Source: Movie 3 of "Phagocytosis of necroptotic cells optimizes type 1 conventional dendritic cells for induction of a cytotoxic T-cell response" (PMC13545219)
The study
The authors engineered mouse TC-1 lung carcinoma cells to switch on one of two death-related proteins when the inducer cumate is added: BimS (intended to trigger apoptosis) or a self-oligomerizing RIPK3 (intended to trigger necroptosis). They then compare how dendritic cells respond to material from the two lines.

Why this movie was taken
It is part of the validation of the RIPK3 line (TC-1-iRIPK3). Cells are filmed in an Incucyte live-cell imager; cumate induction (800 µg/mL), without a death inhibitor, is inferred from the text and not labelled in the frames. Single panel: grey is transmitted light; red is taken to be Cytotox Red Dye, which marks cells whose plasma membrane has become permeable. The printed clock runs from 0 h to 21 h; frames are probably about 1 h apart (inferred from the frame count). Field 1.75 x 1.29 mm; scale bar 400 µm.

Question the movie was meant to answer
Do cell shape and dye signal change over time in TC-1-iRIPK3 cells, and if so when and in what way?

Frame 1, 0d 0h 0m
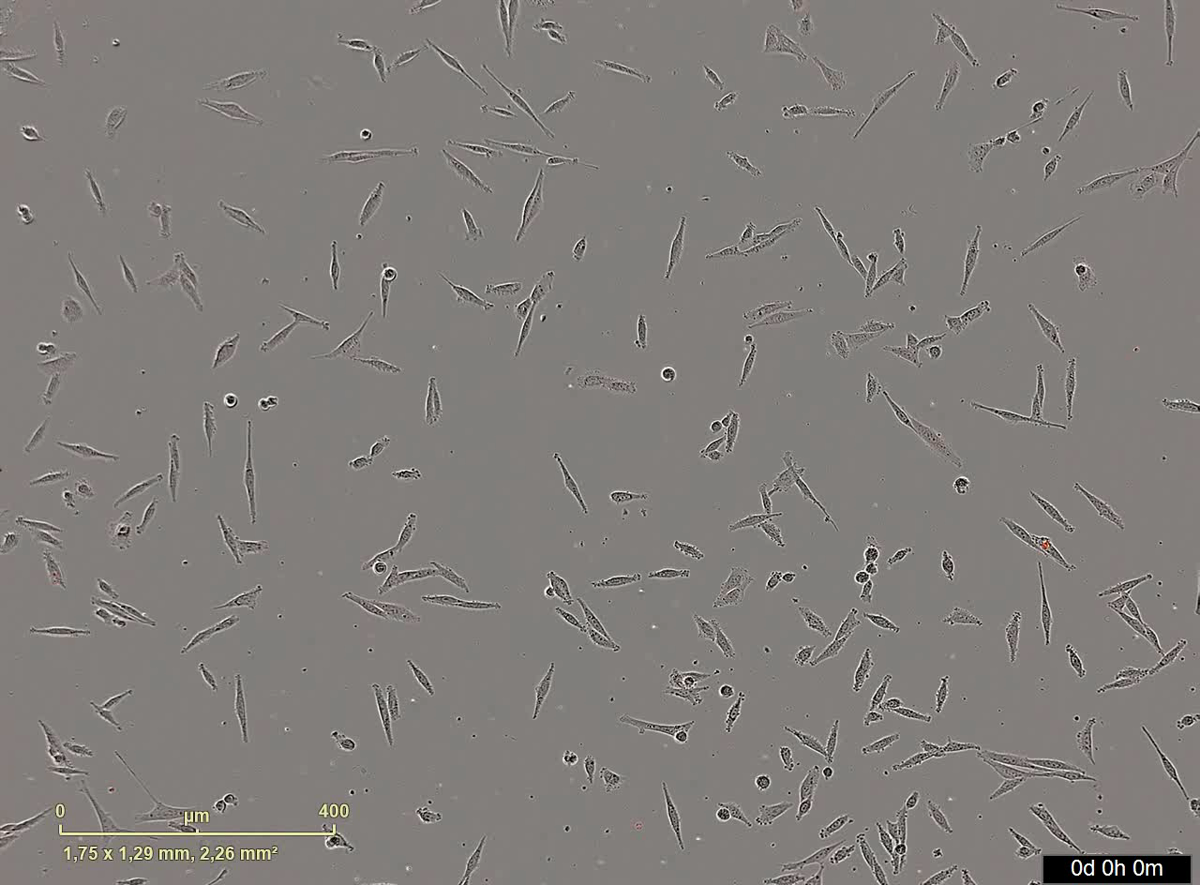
These TC-1 lung carcinoma cells are still alive and spread, with almost all plasma membranes sealed. Most are attached to the dish as spindles or small polygons, singly or in loose clusters with open substrate between them, so their adhesions and cytoskeleton are holding tension. A minority are round and refractile; these could be mitotic, poorly attached or already dying, and one frame cannot separate them. Cytotox Red, which intact membranes exclude and which fluoresces on binding DNA, gives a clear signal in essentially one spot, within a small cell cluster right of centre. That is probably background death. The very faint tint on some other cells is too weak to count as permeabilization.

The engineered part is not visible here. Cumate should relieve repression of the transgene, so the cells must first transcribe and translate RIPK3. Known work shows that oligomerized RIPK3 phosphorylates MLKL, which then assembles at the plasma membrane and permeabilizes it, causing swelling and lysis. RIPK3 can also recruit caspase-8 through RIPK1 and FADD, and no death inhibitor appears to be present, so apoptosis with late dye entry remains possible. The order of shape change and dye entry will help distinguish these routes, though neither identifies the pathway alone.

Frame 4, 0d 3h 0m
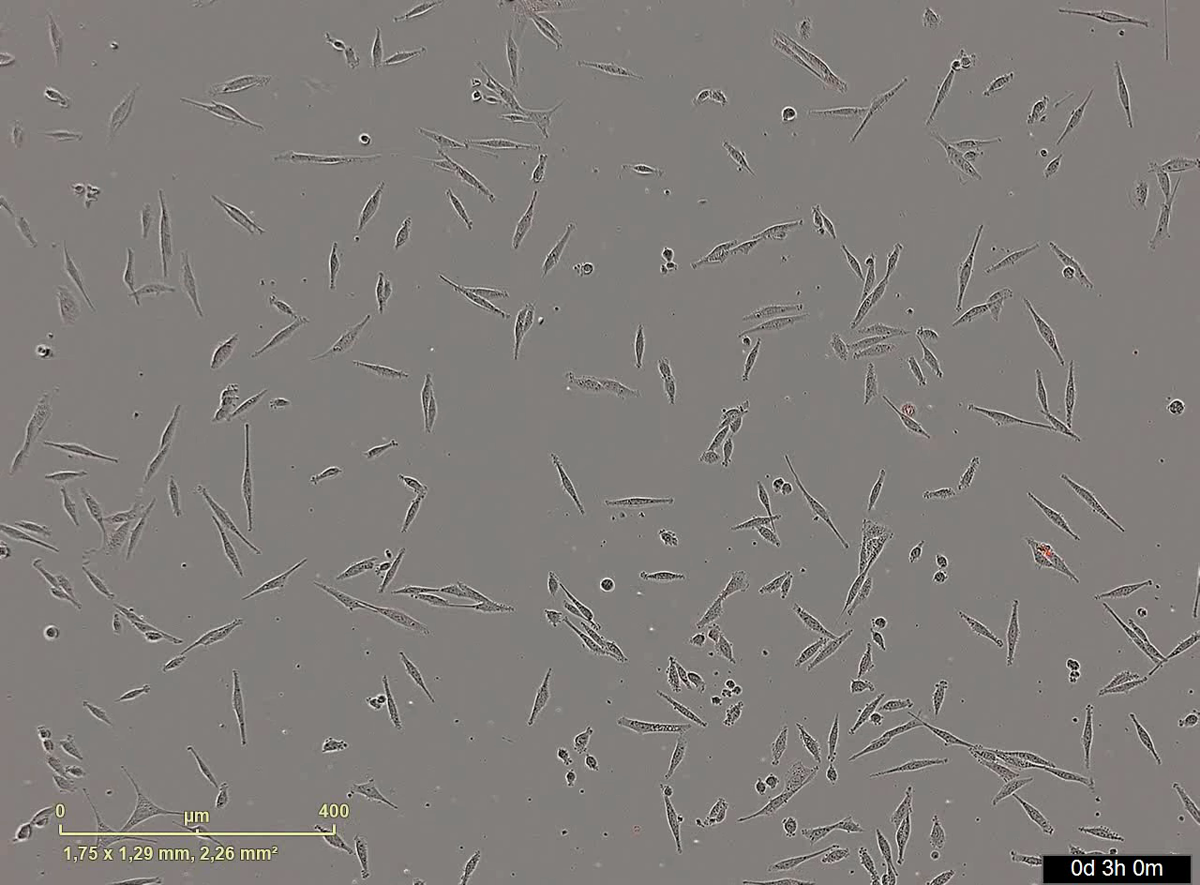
The population is still growing and moving rather than dying, so any induced RIPK3 has not yet produced a widespread lethal effect. Several cells that were round at the start have split into pairs and respread: the isolated round cell near the centre became two adjoining spindles, and another to its right separated into two elongated cells within about two hours. This identifies some of the earlier ambiguous round cells as mitotic. Other cells shift position and change neighbours, which requires working actin and adhesion turnover.

One new permeabilization is visible. A long, flat cell right of centre rounded up by 2 h and by 3 h carries weak, patchy Cytotox Red, next to a still-spread spindle. Rounding therefore preceded detectable dye entry by roughly one frame. This could be early RIPK3-driven death, failed mitosis or background death; a single cell cannot separate them. The original dye-positive spot persists. Most cells are probably still accumulating RIPK3 or remain below its oligomerization threshold.

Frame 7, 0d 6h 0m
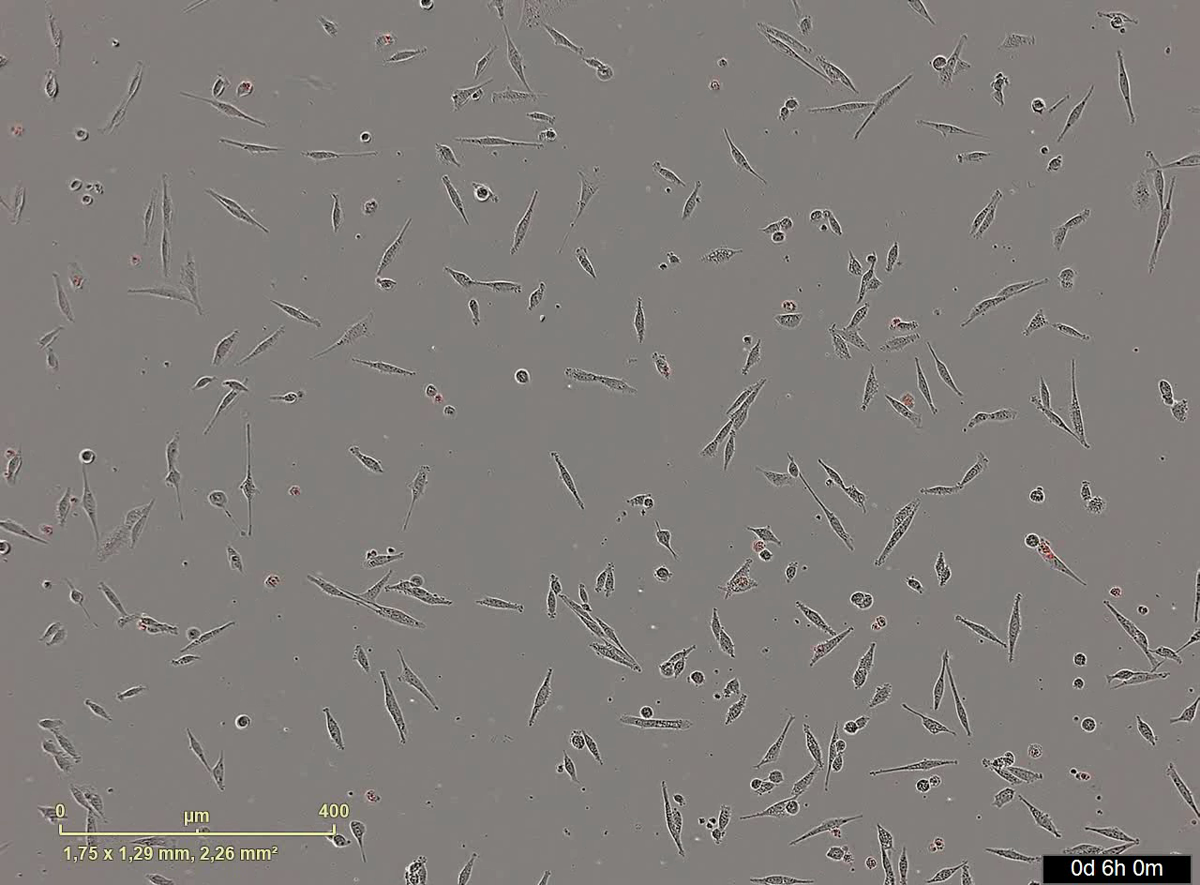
The first scattered wave of death has begun. A few cells are losing membrane integrity while most stay spread, as expected if they reach a lethal level of RIPK3 at different times. Only about two cells held clear Cytotox Red at 3 h and few more at 4 h. By 5 h weakly positive cells appear across the field, and by 6 h there are roughly twenty. That delay fits the time needed to make RIPK3 and activate MLKL, but without an uninduced control some of these deaths could be background.

Round, dye-excluding cells are also more numerous, some beside spindles that remain attached. Most new signal sits in compact or rounded cells, so loss of adhesion seems to precede detectable leakage. Some round cells may still be mitotic. Dye patches over one spread cell in the lower centre could mark its own early leakage or debris lying on it. I see no clear ballooning, and hourly sampling could miss it, so necroptosis and apoptosis with late leakage both remain open.

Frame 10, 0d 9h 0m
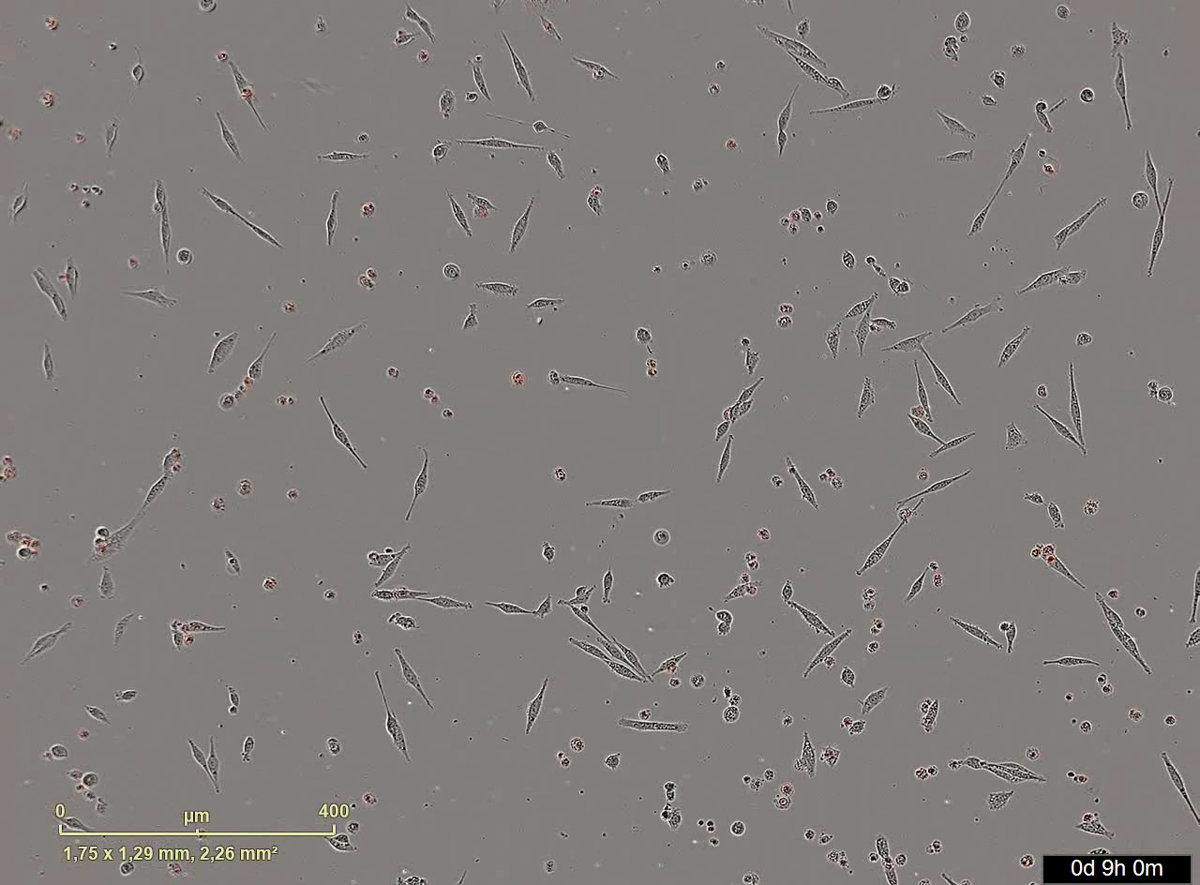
Death is now spreading through the population, probably as more cells cross the RIPK3 activation threshold, while many spindles stay attached and keep moving. Cytotox Red-positive bodies rise from about twenty-five to about sixty, and spread cells become visibly fewer.

The order in individual cells is detachment, often swelling, then leakage. The isolated round cell near the centre excludes dye at 6 h, widens from about 20 to 23 µm and loses its bright refractile edge by 7 h, takes up weak dye at 8 h and stains strongly at 9 h. A spindle below and to its right rounds by 7 h, yet still excludes dye at 9 h, with a dense body inside a smooth, pale rim, so detachment can precede membrane failure by two hours or more.

Other cells balloon plainly. Left of centre, at 8 h, a dense body sits in a clear envelope about 25 µm wide and still excludes dye; in the upper right, a cell already stained at 8 h lies off-centre in a similar envelope. Water entry through MLKL-damaged membrane would do this, although late apoptotic cells can balloon too. Many other dye-positive remains are small, granular and clustered, which also fits apoptotic fragmentation followed by leakage.

Dye on some spindles probably belongs to adhering corpses: one lower-centre spindle stays spread as the stained body shifts beside it.

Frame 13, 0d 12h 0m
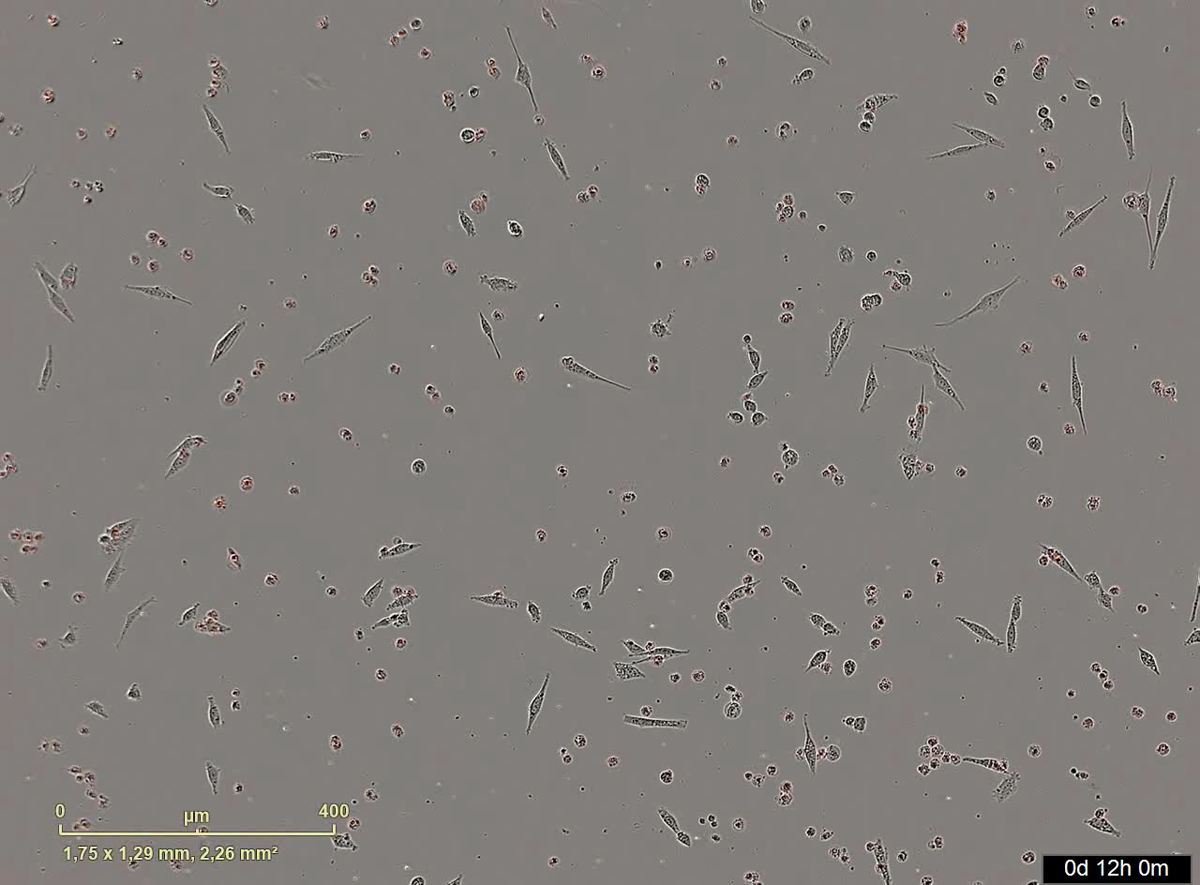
The population is tipping from mostly attached to mostly rounded or dead, probably as RIPK3 activation reaches more cells. New dye entry is at its fastest yet, and Cytotox Red-positive bodies climb from about sixty at 9 h to roughly a hundred at 12 h, while the spread spindles thin out clearly and many remaining cells are shorter.

The time from detachment to leakage varies widely. The pale round cell near the centre, rounded since 7 h, stays dye-excluding through 11 h as a dense body inside a clear rim about 25 µm across, then appears at 12 h as a smaller, stained body. A cell in the upper right does much the same: it widens from about 25 to 28 µm between 9 and 11 h, its contents gathered to one side of a pale envelope, and first stains at 12 h. Swelling before dye entry suits rupture by MLKL, although late leakage from an apoptotic cell remains possible. A spindle to the left of the central cell moves faster: elongated at 10 h, shrunken at 11 h, stained at 12 h. Farther left, another spindle rounds between 11 and 12 h with its membrane still sealed.

These differences probably reflect unequal RIPK3 levels or membrane repair. Some cells resist so far: the blunt, elongated cell in the lower centre stays spread and unstained.

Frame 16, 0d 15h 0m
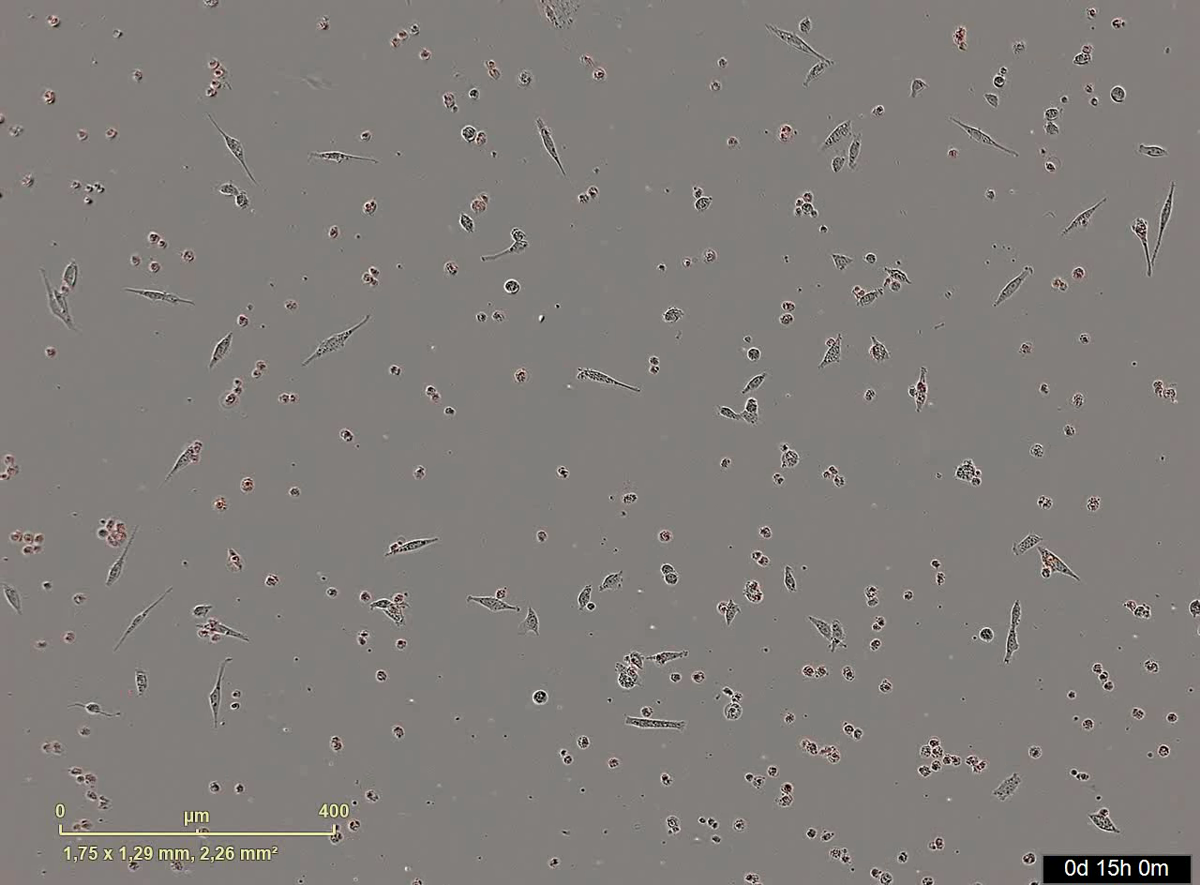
The wave of death is slowing: Cytotox Red-positive bodies level off near a hundred, with fewer than ten new ones an hour against some twenty an hour from 9 to 12 h. The cells most sensitive to RIPK3 have probably already died, leaving those with less of it or better membrane repair.

Some cells still detach and collapse. Right of centre, one spindle present at 12 h is round and sealed at 13 h, then a smaller, granular body with at most faint dye at 14 and 15 h. Left of centre, the spindle that rounded by 12 h, still excluding dye, collapses to a small body within an hour. Such shrinkage could follow rupture of a swollen cell, but apoptotic condensation fits too.

Rounding alone does not mean death. One round cell near the centre, rounded since about 7 h, becomes an unstained pair by 14 h, probably by an unusually slow division. Two further spindles round late, one toward the right between 13 and 14 h and one in the lower centre between 14 and 15 h. Both are compact, bright-edged spheres about 20 µm wide without the pale rim of the ballooning cells, and both exclude dye at 15 h, so mitosis is at least as likely as early death.

The blunt lower-centre cell stays attached, and other survivors still extend and move.

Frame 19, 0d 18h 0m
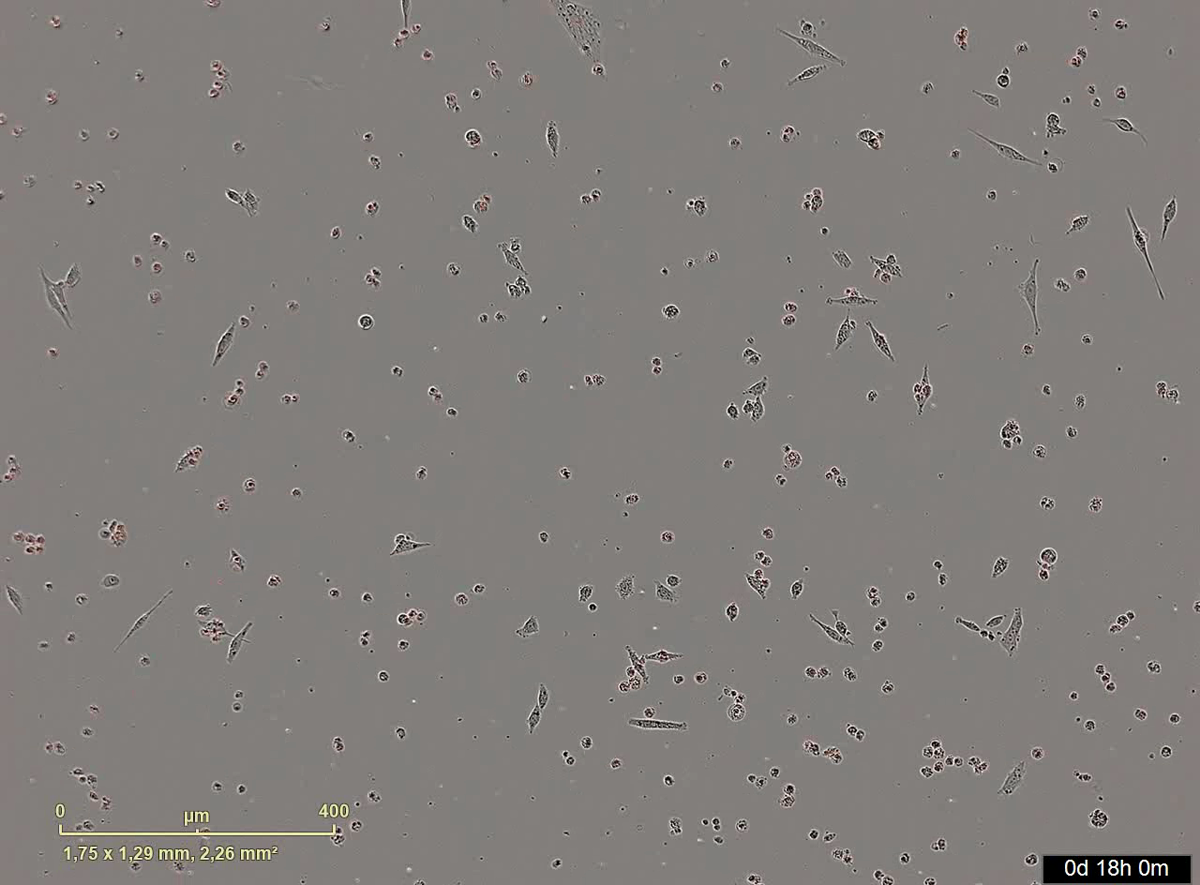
Death continues at a slower pace, and the surviving cells are still dividing, so RIPK3 has not stopped the whole population. The lower-centre spindle that had rounded by 15 h becomes two attached, elongated cells by 18 h, and the round cell beside a spindle in the lower right divides in the same way, so their rounding was mitotic. Such cells probably carry too little active RIPK3 to die, at least so far.

Elsewhere the death sequence repeats. The central spindle rounds between 15 and 16 h into a smooth cell that still excludes dye, then collapses into small, granular, stained bodies by 17 h. A lower-centre cell drawn out on thin processes at 17 h, with dye already over it, is replaced by small stained bodies at 18 h. The long spindle left of centre rounds between 17 and 18 h while still excluding dye.

A dye-bearing spindle on the right also rounds by 18 h, with Cytotox Red mainly in bodies beside it, supporting adhering corpses as the source. Corpses dim by about a third between 16 and 18 h across the field, perhaps through DNA loss, bleaching or a change in detection, so the falling number of visibly stained bodies does not mean fewer dead cells, and dye brightness underestimates cumulative death.

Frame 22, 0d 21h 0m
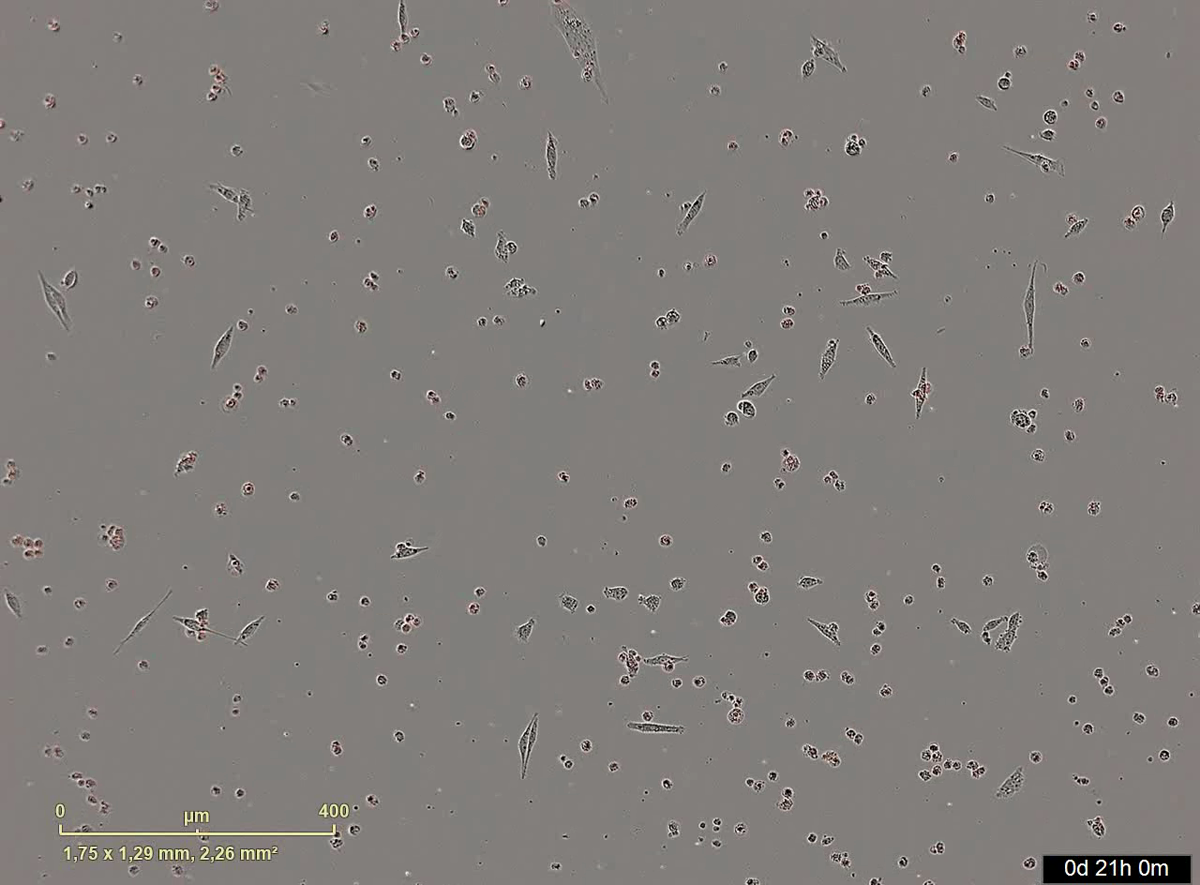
Death has slowed to a few cells, while a few dozen attached survivors keep moving among far more numerous corpses. Only two or three new dye-positive bodies appear each hour, though dimmed dye may hide others. Toward the right, the dye-bearing spindle that rounded by 18 h swells into a pale balloon around a dense body, widening from about 23 to 31 µm by 21 h, which would more than double its volume if it is spherical. This is the widest balloon followed, and resembles those seen from 8 h onward. It fits MLKL-driven membrane damage, but dying apoptotic cells can balloon too, and this one shows little Cytotox Red.

Other deaths are quick. The cell left of centre that was round and sealed at 18 h is smaller and stained by 19 h, and the long spindle near the right edge retracts into a round, dye-bearing body within an hour. Conversely, a rounded cell above and right of centre respreads into a spindle.

Overall, scattered dye entry from about 5–6 h builds into widespread death by 12 h and then tails off, usually following rounding and in several cells swelling. That supports induced lytic death, but this movie alone cannot prove necroptosis without an uninduced control, phospho-MLKL or inhibitors. Survivors probably express too little active RIPK3.

